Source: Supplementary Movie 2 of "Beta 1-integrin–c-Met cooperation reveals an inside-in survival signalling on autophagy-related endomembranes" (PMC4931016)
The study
The authors ask how the adhesion receptor β1-integrin and the receptor tyrosine kinase c-Met, which is activated by its ligand HGF, affect each other's location and signalling in several cell lines.

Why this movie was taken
It follows both molecules in living cells, alongside assays on fixed cells. The cells are MDA-MB-468, a human breast cancer line, growing on a glass-bottom dish. β1-integrin at the cell surface was labelled on ice with an Alexa Fluor 488-conjugated antibody (K20, recognises total β1-integrin; green). After washing, HGF-AlexaFluor-555 (red, marks ligand-bound c-Met) was added for 10 min on ice and washed off before filming. Yellow means green and red signals overlap in the image. Single panel, confocal (LSM710, 63x objective, section depth 1.1 µm). The Methods give 37 °C and one picture every 14 s for live confocal imaging; the caption gives about 45 min of filming. No clock or scale bar is visible in the frames supplied.

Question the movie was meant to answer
Where do the labelled β1-integrin and the labelled HGF go over time, and how do their positions relate to each other?

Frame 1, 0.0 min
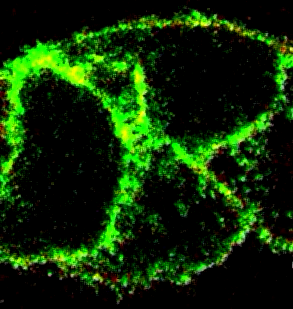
This is a small cluster of MDA-MB-468 breast cancer cells, caught as surface receptors held in place by cold are about to be free to move. β1-integrin pairs with an α subunit to grip matrix, and in other cells it cycles continually between the plasma membrane and endosomes. HGF normally makes c-Met dimerise and phosphorylate itself; the receptor is then internalised, often through clathrin, and can keep signalling from endosomes before being recycled or degraded. Labelling on ice blocks endocytosis, so the experiment follows one surface cohort of each molecule and asks whether they enter together.

At this moment both are mostly still at the surface. K20-labelled integrin outlines the free margins and cell–cell borders, while the cell interiors, probably including nuclei, are largely empty. HGF is sparser and patchier; its strongest patches lie within integrin-rich membrane, especially around the upper part of the left-hand cell and along contacts. Broad labelled zones there may be ruffled or obliquely cut membrane. Faint integrin puncta inside the lower and right-hand cells could be early endosomes or grazed surface folds.

Overlap at this resolution shows shared membrane regions, not binding; HGF can also stick to heparan sulphate, and the bivalent antibody could itself cluster integrin.

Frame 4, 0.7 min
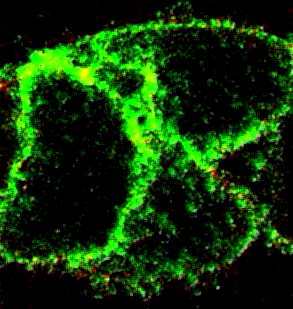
Both receptor populations remain mostly at the plasma membrane: integrin still outlines every cell, and the interiors have gained no distinct vesicles shared with HGF. This is expected less than a minute into filming; in other cells a single clathrin-coated pit commonly takes about 30 to 90 s to mature, and membrane just off ice may be slower.

The main HGF-rich patch, on the shoulder of the left-hand cell where it meets its upper neighbour, persists within integrin-rich membrane and looks more compact than at the start. Ligand-bound c-Met may be gathering there, though a membrane fold tilting through the section would look similar.

Faint integrin speckle appears in several cells at once in the latest frame, just as the contacts broaden and the lower cell's margin becomes ragged. That pattern fits a small focus shift onto sloping, ruffled membrane better than a sudden synchronous burst of endocytosis.

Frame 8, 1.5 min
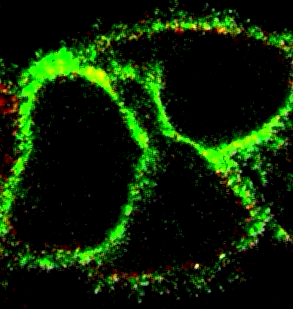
Both receptor cohorts are still mostly in the plasma membrane, and the integrin speckle that filled the cells has gone. It vanished from every cell within about 15 to 30 s while the upper cell's contacts with its neighbours narrowed from broad bands to thin lines. Simultaneous clearing fits the optical section moving to a level where the membranes stand more upright, so the faint puncta I first offered as possible early endosomes were more likely grazed surface folds.

HGF still sits within integrin-rich membrane on the left-hand cell's shoulder, now as an elongated arc rather than a compact patch, which weakens the case for progressive gathering. Along the free margins of the upper and lower cells, small HGF-rich spots lie at the inner edge of a ragged integrin fringe. They could be ligand-bound c-Met in pits or vesicles just beneath the surface; alternatively, integrin may extend onto microvillus-like protrusions while HGF stays nearer the cell body. None has visibly moved inward, so uptake is not yet shown.

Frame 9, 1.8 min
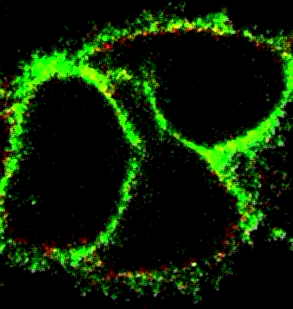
Both cohorts are still mainly at the cell surface, but ligand-bound c-Met now stands out more clearly as a layer just inside the integrin fringe. HGF spots form a broken row along the upper cell's free margin, the lower cell's lower and right margins and the base of the left-hand cell. Because HGF lies inward on opposite sides of the cluster, a simple sideways channel misalignment cannot explain the layering, though a depth mismatch could. HGF may mark pits or vesicles close beneath the membrane, or cell-body membrane at the base of integrin-bearing protrusions; the spots still hug the edge, so deeper transport is not shown.

At cell–cell contacts and on the left-hand cell's shoulder, HGF remains within integrin-rich membrane. One integrin punctum has appeared inside the left-hand cell, near its outer side, without obvious HGF. It could be an early endosome, but a single frame cannot exclude a surface fold or noise.

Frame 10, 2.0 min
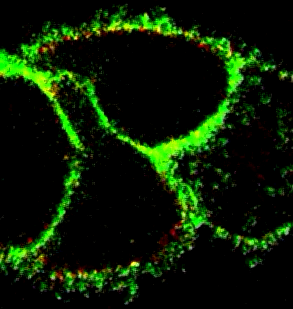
Both receptor cohorts remain mainly at the plasma membrane. The whole cluster is displaced together within about 14 s with its contacts intact, so this is the field shifting, not cell migration. Once that is allowed for, HGF patches on the upper cell's free margin and the lower cell's right edge keep nearly the same positions relative to the cells, as does a spot containing both labels at the lower cell's base. Ligand-bound c-Met is therefore fairly stable at or near the edge over this interval, with no clear inward transport.

More of the right-hand cell is now in view. It carries scattered integrin clusters, mostly without strong HGF, while its neighbours' interiors are nearly empty. Some were already present, so they are not a new burst of uptake; the section probably grazes this cell's ruffled surface, though endosomes remain possible.

A faint dot with both signals lies inside the lower cell, a candidate vesicle needing confirmation. The left-hand cell's earlier integrin punctum is now out of view and cannot be tested.

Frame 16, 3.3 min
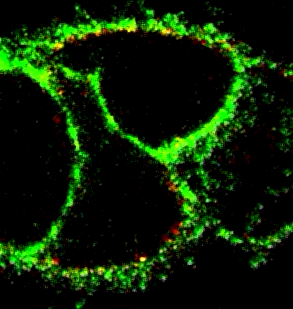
Ligand-bound c-Met is condensing into more distinct spots at the cell edge, but most of it and most β1-integrin remain at or near the plasma membrane. HGF clusters on the lower cell's right margin and a spot carrying both labels at its base persist for over a minute, and another double-labelled spot becomes more compact at the upper cell's left tip. Such persistence favours real clusters over noise; they could be pits, vesicles held in cortical actin, or patches still on the surface.

In the left-hand cell, an HGF spot with little integrin now lies clearly inside the contact with the lower cell. It is the best candidate yet for internalised ligand, but it is distinct only in the latest frame, so neither its origin nor its fate is known. The faint double-labelled dot inside the lower cell was not sustained, which weakens it as a candidate vesicle. Integrin along the left-hand cell's contact thinned and partly refilled, more likely a shifting section than lasting loss.

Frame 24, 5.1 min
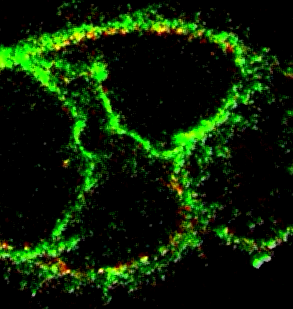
Most ligand-bound c-Met and β1-integrin remain at or near the plasma membrane, but there is now a better candidate for shared uptake. In the left-hand cell, a spot carrying both labels lies just inside the contact with the lower cell at 4.9 min and, if it is the same spot, sits deeper 14 s later. It may be a vesicle carrying both cargoes, but the contact bends away at the same time, exaggerating its apparent depth, and two frames do not make a track.

The HGF-only spot I favoured in this cell disappeared by the next frame, so it no longer supports internalisation.

Along the upper cell's free margin, HGF clusters still line the inner side of the integrin fringe, and the double-labelled spot at the lower cell's base persists. These clusters are probably held at the membrane or in the cortex. The late kinking of several contacts, with faint integrin speckle in the lower cell, may combine membrane remodelling with a shifted section.

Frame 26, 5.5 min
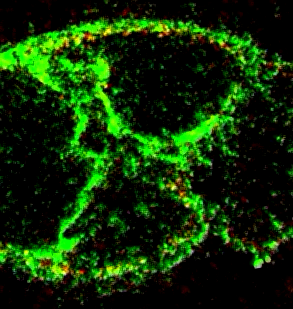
Most β1-integrin and ligand-bound c-Met still sit at or near the plasma membrane, and the case for shared uptake is unsettled. The double-labelled spot inside the left-hand cell is still in the same place at 5.3 min, though much fainter, and cannot be found at 5.5 min. It took no further step inward, and since the fading ends in a frame where the whole section changes, it may simply have left the plane.

In the last 14 s, integrin speckle returns in all the cells as contacts thicken and distort. Faint HGF speckle also rises in cell-free areas, so part of this is probably a change in focus or signal level, not synchronous endocytosis. The larger integrin patches in the lower cell, mostly without HGF, could be grazed folds or endosomes.

HGF-rich clusters on that cell's right margin regroup but persist, some overlapping integrin and lying slightly inside the edge. Double-labelled spots along its base persist too. These are probably receptor clusters held in membrane or cortex, possibly pits or vesicles just beneath it.

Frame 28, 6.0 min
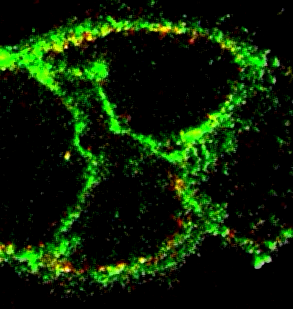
A vesicle carrying both ligand-bound c-Met and β1-integrin is now the strongest candidate for shared uptake. A compact double-labelled spot lies in the left-hand cell beside its contact with the lower cell at 5.7 min and is still there 14 s later, clearly separated from the membrane. It may be the spot seen in this part of the cell at 4.9–5.3 min, returning to the section as the speckle clears, but its identity is unproven. The small extra gap could reflect slight inward movement or the contact reshaping.

Most of both cohorts is still at or near the plasma membrane. Integrin speckle cleared from all the cells within 14 s as contacts thinned, so the lower cell's large integrin patches were more likely grazed folds than endosomes. With that clutter gone, HGF clusters again line the inner side of the integrin fringe along this cell's right margin and base. The persistent cluster high on the right margin draws into a tighter, partly double-labelled spot, perhaps receptor gathering in pits or in vesicles just beneath the membrane.

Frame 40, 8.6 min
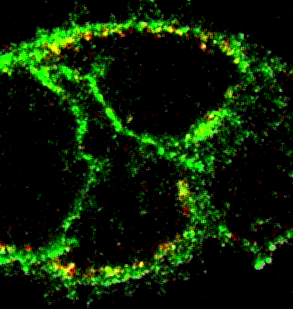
A vesicle carrying β1-integrin and ligand-bound c-Met is now better supported. The double-labelled spot in the left-hand cell, first clear at 5.7 min, stays off the contact with the lower cell in every view through 6.8 min, too long for noise. It is missing at 7.1 min, and a fainter spot near the same place until 7.7 min may or may not be the same one. Its distance from the contact rises and falls without net inward travel, so it is probably an endosome tethered or jiggling in the peripheral cytoplasm, though a membrane infolding is not excluded.

Higher up in the same cell, an HGF-rich spot with little integrin holds its place well off the contact from 6.6 to 7.9 min. Ligand-bound c-Met is therefore probably inside some vesicles without much labelled integrin. By 8.6 min neither spot is distinct.

Most of both cohorts remains at the cell edge. The cluster high on the lower cell's right margin becomes compact and strongly double-labelled by 7.7 min, and stays so at 8.6 min with an HGF-rich spot beside it. Integrin and c-Met probably share a lasting patch or group of vesicles in the cortex there, still not moving deeper.

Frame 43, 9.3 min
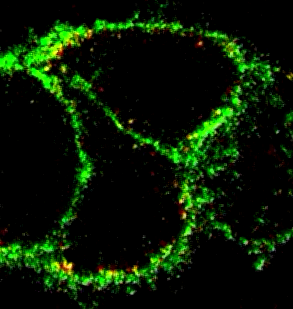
Small double-labelled spots now lie on both sides of the upper–lower cell contact, making shared entry of β1-integrin and ligand-bound c-Met more plausible, though most of both remains at the edge. The best candidate is in the upper cell: a spot just inside this contact, already in view at about 7.9 min, is seen at 8.6, 8.8 and 9.3 min in nearly the same place, with only a faint, mainly HGF signal at 9.0 min. More than a minute of persistence argues against noise. It could be an endosome held in the cortical cytoplasm, with no inward run. Its partner in the lower cell is distinct only at 9.3 min.

Near the right end of the upper cell's free margin, an HGF-rich spot also persists, now separated from the integrin line, possibly ligand in a vesicle beneath the membrane.

In the last 14 s contacts straighten and thin, the upper cell's integrin-rich knob disappears and interior speckle clears throughout the cluster, so the section has jumped to another level. The loosening of the lower cell's right-margin cluster in this one view is most simply the same jump, not a change in the receptors.

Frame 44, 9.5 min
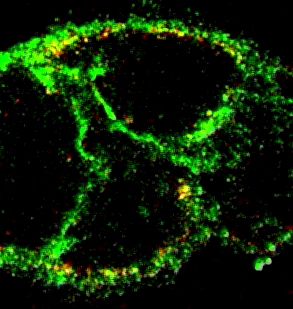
Both receptor cohorts remain mainly at the cell edge, and the lower cell's right-margin cluster is again a compact, strongly double-labelled patch. Its return within 14 s, together with the upper cell's integrin knob and the kinked contacts, confirms that the view at 9.3 min came from a different level. β1-integrin and ligand-bound c-Met probably share a lasting patch or vesicle group there, still close to the edge.

Just inside the upper–lower contact, the upper cell's candidate endosome persists nearly in place, now looking richer in HGF than integrin. Its partner in the lower cell is no longer distinct, which weakens the case for entry on both sides. A small HGF-rich spot appears inside the left-hand cell near its kinked contact, but one frame cannot establish uptake.

HGF again forms a nearly continuous row inside the upper cell's integrin fringe. As contacts kink and integrin speckle returns throughout the cluster, a section shift is likelier than sudden receptor redistribution.

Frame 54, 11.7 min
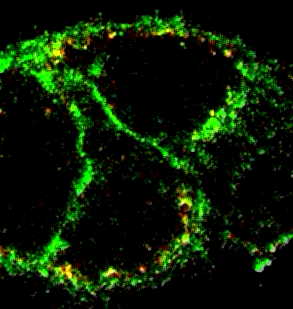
Ligand-bound c-Met and β1-integrin are becoming organised into discrete shared clusters just inside the cell edge, rather than travelling toward the cell centre. The lower cell's right-margin cluster persists throughout, and from 10.6 min HGF links it to spots farther down that side. By 11.7 min this is a beaded, partly double-labelled chain, with a separate integrin layer outside it. Along the same cell's base, two compact double-labelled spots hold nearly fixed places from about 10.6 min. These may be pits or early endosomes held in cortical actin, but clusters on folded membrane would look similar.

A compact double-labelled spot also becomes distinct on the upper cell's right shoulder from about 11.0 min, and HGF along its free margin looks more punctate. Thinner, cleaner contacts suggest that a better section contributes, since integrin speckle filled the cells around 9.7–10.1 min and then cleared.

The upper cell's candidate endosome beside the contact is no longer distinct. The left-hand cell's HGF spot near its kinked contact was not sustained, but in the last view an HGF-rich spot stands well clear of that contact farther up; one frame cannot yet show that it is a vesicle.

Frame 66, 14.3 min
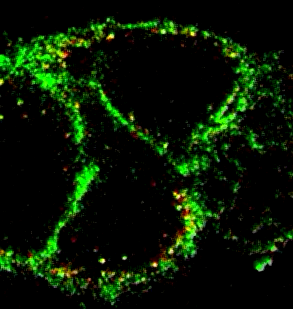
Some β1-integrin and ligand-bound c-Met now appears to have entered the left-hand cell together, the clearest sign so far of shared endocytosis. An HGF-rich spot stays well clear of this cell's contact until 12.8 min; from 13.0 min, spots carrying both labels in changing proportions occupy nearly the same place, and others lie nearby, one of them already double-labelled at 11.9 min near the cell's integrin-rich corner. The surrounding cytoplasm stays dark, so these are probably endosomes rather than grazed membrane. The change from HGF-rich to double-labelled could mean cargo-bearing vesicles fused, but one spot may have replaced another. I see no sustained run toward the cell centre.

In the lower cell, the two compact double-labelled spots along the base persist. One draws slightly inward between about 12.6 and 13.9 min and then stands clear of the fringe, although the fringe bulging outward exaggerates the gap. These too are probably endosomes or clusters held in the cortex.

Most integrin remains at the surface, while the right-margin chain persists in the cortex. The HGF-rich shoulder patch breaks into smaller spots, which could reflect uptake or membrane remodelling.

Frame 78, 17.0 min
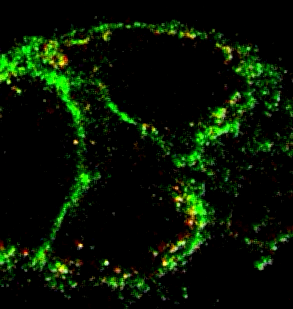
The left-hand cell now holds several vesicle-like spots at once, which strengthens the case that β1-integrin and ligand-bound c-Met enter together. One stays just inside its contact with the lower cell from 14.8 to 17.0 min. It begins richer in integrin and ends as a clear double-labelled spot, drifting little relative to the contact. Another, farther from the membrane, can be followed with less certainty from 14.8 to 16.5 min. Its label balance flips between neighbouring frames, so noise or movement between channel scans is likelier than cargo sorting. Both behave like early endosomes held in the peripheral cytoplasm, with no run toward the cell centre.

In the lower cell, a double-labelled spot remains just inside the base at 17.0 min although the fringe no longer bulges outward, supporting a vesicle. Its right-margin chain persists in the cortex.

The shoulder patch regroups into a compact HGF-rich cluster by 16.5 min, so its earlier break-up was not lasting uptake. Most integrin remains at the surface.

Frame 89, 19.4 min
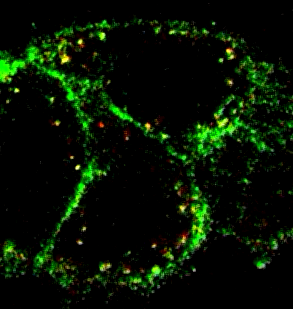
Β1-integrin and ligand-bound c-Met are now gathering in separate, shared vesicle-like spots in the peripheral cytoplasm of all three main cells, as expected if endocytosis delivers both to early endosomes. In the left-hand cell, a double-labelled spot holds its place well off the contact, with an HGF-rich neighbour on the same side of it from 17.4 to 18.5 min. The gap between them narrows a little but they stay distinct, which suggests two adjacent endosomes with different cargo balance. The spot beside the contact stays where it was until 18.5 min while the contact bows away from it, so the widening gap is membrane movement, not inward drift. It then disappears, and the spots seen farther up the contact from 18.7 min are probably others.

In the lower cell, several HGF-containing spots appear beneath its contacts, some double-labelled. In the upper cell, compact shared spots now stand apart from the integrin fringe, and the shoulder patch loosens into smaller spots. That patch appears to lie on the upper cell's side of the contact, so I probably assigned it to the wrong cell.

Contacts stay thin and interiors dark, which argues against grazed membrane. Most integrin remains at the surface, and nothing runs to the cell centre.

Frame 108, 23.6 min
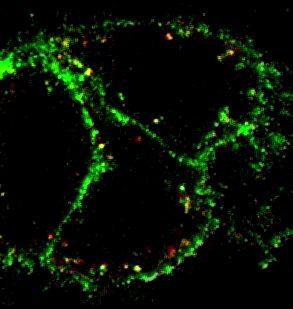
In the lower cell, ligand-bound c-Met and β1-integrin are becoming more clearly separated from the surface, as expected for endosomes held in the peripheral cytoplasm. Its right-margin cluster touched a thick integrin band at 19.4 min. By 20.7 min a dark gap begins to open, and although the cluster loosens around 22.9 min, at 23.6 min it is a compact, mostly double-labelled group well inside the edge. The cluster has barely moved inward; the membrane bulged outward and its integrin band became patchy, so the gap does not by itself show inward transport.

The same cell shows a vesicle-like spot on the move. A compact spot, usually double-labelled, appears between its two upper contacts at 20.1 min and by 21.6 min has slid about three of its own widths alongside the left-hand cell, parallel to the membrane. A similar spot lies against that contact at 22.1–22.5 and 23.4–23.6 min, but it drops out in between, so identity is uncertain. This resembles short-range transport within the cortex rather than a run inward.

In the upper cell, a double-labelled spot sits just off the contact at 21.6 min, and one is there again at 22.9 and 23.6 min, probably the same vesicle. The left-hand cell's spots thin out after 19.4 min, leaving one or two; the rest probably left the section, though recycling or fusion is possible. Much integrin remains at the surface.

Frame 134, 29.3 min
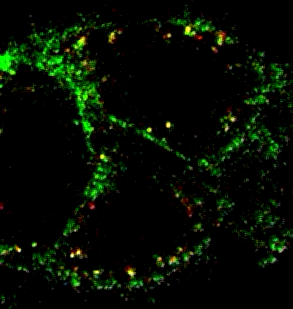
In the upper cell, β1-integrin and ligand-bound c-Met share compact spots apart from the membrane for minutes at a time, which strengthens the case for shared early endosomes. One double-labelled spot stays just inside the contact with the lower cell in most views and at 29.3 min is clear of it, with a second at the contact's edge. At this cell's right-hand junction, a patch is integrin-rich at 23.6 min, strongly double-labelled by 24.3 min, weaker around 26 min, bright again at 26.5–27.4 min and once more at 28.5–29.1 min, all in nearly the same place. The integrin line beside it moves away and thins, so the patch ends up off the contact. This fits a group of vesicles held at the cortex and drifting through the section better than a single uptake event.

In the lower cell, shared spots sharpen along the inside of the basal fringe, but the right-margin cluster ends looser and richer in HGF. An HGF-rich spot below the upper contact persists to about 26.5 min, so the two cargoes do not always coincide.

Surface integrin looks patchier, especially along the left–lower contact, perhaps from internalisation or reshaping. Vesicles remain peripheral, with no sustained movement to the cell centre.

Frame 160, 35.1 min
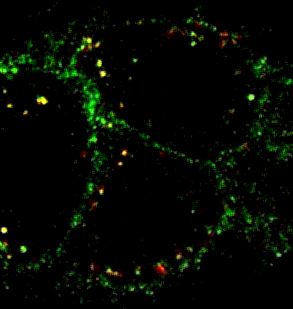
Shared endocytosis now has its best time course: in the left-hand cell, a vesicle-like body carrying β1-integrin and ligand-bound c-Met can be followed inward. It appears beside the bright integrin knob at 30.0 min, stays there to 31.1 min, is larger and free of the membrane at 31.3 min, and by 34.0 min has travelled about one-sixth of the upper cell's breadth, far more than the field drifts. HGF-rich spots already wait where it is heading. It comes to lie against one of them at 32.9–33.1 min, and from 34.0 min one compact, strongly double-labelled body occupies their place, where it stays through 35.1 min. This looks like an endosome carried to an HGF-rich one and fusing with it. It splits into two spots around 32.2 min on the way, and fusion cannot be told from close contact here. It remains well short of the cell centre.

In the lower cell, a shared spot persists near the three-cell junction from 31.3 min and has a neighbour at 35.1 min. Shared spots also stand clear inside the upper cell's left side. The lower cell's long-lived right-margin cluster fades after 30.2 min, perhaps through dispersal or departure from the section.

The knob and contacts have lost integrin signal, consistent with uptake, but bleaching, antibody loss or reshaping could contribute.

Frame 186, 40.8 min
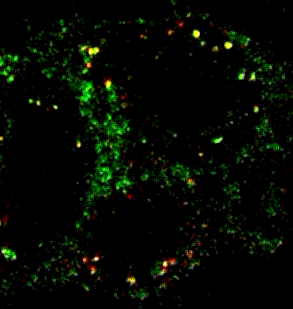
The upper cell now holds the steadiest set of vesicle-like spots carrying both β1-integrin and ligand-bound c-Met. At its left tip a bright double-labelled cluster is strong from 36.4 min and stays in place through 40.8 min. At its right shoulder, where ragged HGF-rich clusters lay at 35.1 min, two compact double-labelled spots sit inside the fringe from 36.6–36.8 min and barely move, with smaller shared spots farther down that side. They fit early endosomes anchored in the peripheral cytoplasm. Their sudden appearance does not show cargo concentrating, because the section shifts at the same moment: integrin brightens across the cluster and debris beside it comes back into view. Shared spots also line the lower cell's base, though by 40.8 min they are looser and richer in HGF.

In the left-hand cell, the large inner body resolves into two spots at 36.2–36.6 min and dims as the section shifts, with small spots remaining near its place. It may have split, or two joined vesicles may have been seen from another level. A new shared spot stays beside the contact from 38.8 min.

Contacts broaden and the upper–lower one slides toward the lower cell, suggesting cell reshaping or a tilted section. Integrin rises again after the dip near 36 min, so that dip was largely focus, although the free margins stay sparse.

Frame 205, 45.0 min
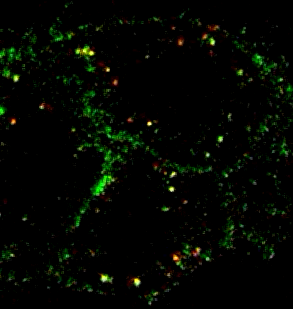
By the end of filming, β1-integrin and ligand-bound c-Met share many compact vesicle-like spots in the peripheral cytoplasm, while integrin-rich membrane remains at the contacts. This fits shared endocytosis into early endosomes that mostly stay near the surface.

The double-labelled cluster at the upper cell's left tip stays bright to the last view, the longest-lived shared structure of this period. In the lower cell, the loose basal clusters tighten into two bright double-labelled spots at about 41.0 min. One repeatedly loosens, near 42.5 and 44.0 min, and re-forms; at 45.0 min there are again two. They change shape but do not run inward. In the left-hand cell, a small group well off the contact splits and regroups: two or three spots become an integrin- and HGF-bearing cluster, then one spot with an HGF-rich tail. Endosomes touching, fusing or dividing would look like this, as would movement through the section.

The upper cell's bright shoulder pair lasts until 43.5–44.1 min, then gives way to smaller, unevenly labelled spots, through dispersal or loss from focus. As contacts narrow, shared spots appear at and beneath the lower cell's upper contact from 43.9 min and are compact and double-labelled by 44.6–44.8 min. Nothing shows sustained transport to the cell centre, and overlap still cannot prove binding.

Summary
Β1-integrin grips matrix and cycles between surface and endosomes; in other cells HGF-bound c-Met is internalised, often through clathrin, and keeps signalling from endosomes (PMC9624249). Ice-labelling gave these MDA-MB-468 cells one surface cohort of each. From 0 to about 5 min both stayed mainly at free margins and cell contacts, with HGF spots just inside an integrin fringe from about 1.8 min. Early interior speckle came and went in all cells together, probably as grazed membrane. From about 5.7 min the left-hand cell held a double-labelled spot off its contact, and by 13.0–19.4 min similar spots were present in all three main cells, probably endosomes. One spot slid along a contact in the lower cell (20.1–21.6 min), and one body moved inward from the left-hand cell's edge and joined an HGF-rich spot (30.0–34.0 min). Other shared spots mostly stayed peripheral. Over the film, integrin on the upper free margin fell about tenfold or more and on the lower cell's base about fourfold, while the brightest HGF signal fell by less than half. Bleaching alone would not dim margins so much more than contacts and spots, so uptake probably contributed, along with antibody loss or focus.

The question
The movie answers this partly. Both labels start at the cell surface (0.0 and 3.3 min) and later share many compact spots separated from it (19.4 and 45.0 min), as expected if they enter together. Early overlap says little, because integrin covers so much of the edge that shifting one label slightly still leaves much overlap; late in the film about two-thirds of HGF signal still coincides with integrin, against about 6% after such a shift, so the late sharing is not chance. It is incomplete: much integrin stays at contacts without HGF, and some HGF-rich spots carry little integrin (6.6–7.9 and 23.6–26.5 min). One double-labelled body was followed from beside the membrane into the cytoplasm (30.0–34.0 min), but its formation was not seen, so shared entry in one vesicle cannot be told from separate entry followed by meeting in endosomes. One optical section, shifting focus and the absence of an endosome marker limit the reading. Overlap does not prove binding, and nothing here shows which receptor drives the other.

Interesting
First, integrin persists longest on part of the left–lower contact, which loses only about half its signal while the free margins become sparse (45.0 min). Junctional integrin may be stabilised or slow to internalise. Confidence is moderate because focus varied; surface-antibody stripping, z-stacks and a cadherin marker would test it.

Second, HGF lies inside the integrin fringe on opposite sides of the cluster before clear uptake (1.8–9.3 min). c-Met may sit at the base of protrusions or in pits, while integrin extends outward. The layering is fairly secure, its cause is not; clathrin or ezrin labelling, swapped fluorophores and electron microscopy would help.

Third, shared spots stay peripheral for tens of minutes, beside spots with unequal cargo (17.4–18.5 and 45.0 min). In the authors' Supplementary Movie 1, other cells filmed from 30 min after HGF hold double-labelled spots clustered well inside. The difference could mean cortical tethering, slower transport or cell type. Confidence is moderate for position, though the dark interiors may be nuclei, and low for sorting. Rab5, Rab4 and Rab7 markers, a nuclear dye, fast 3D tracking and actin or microtubule inhibitors would test it.

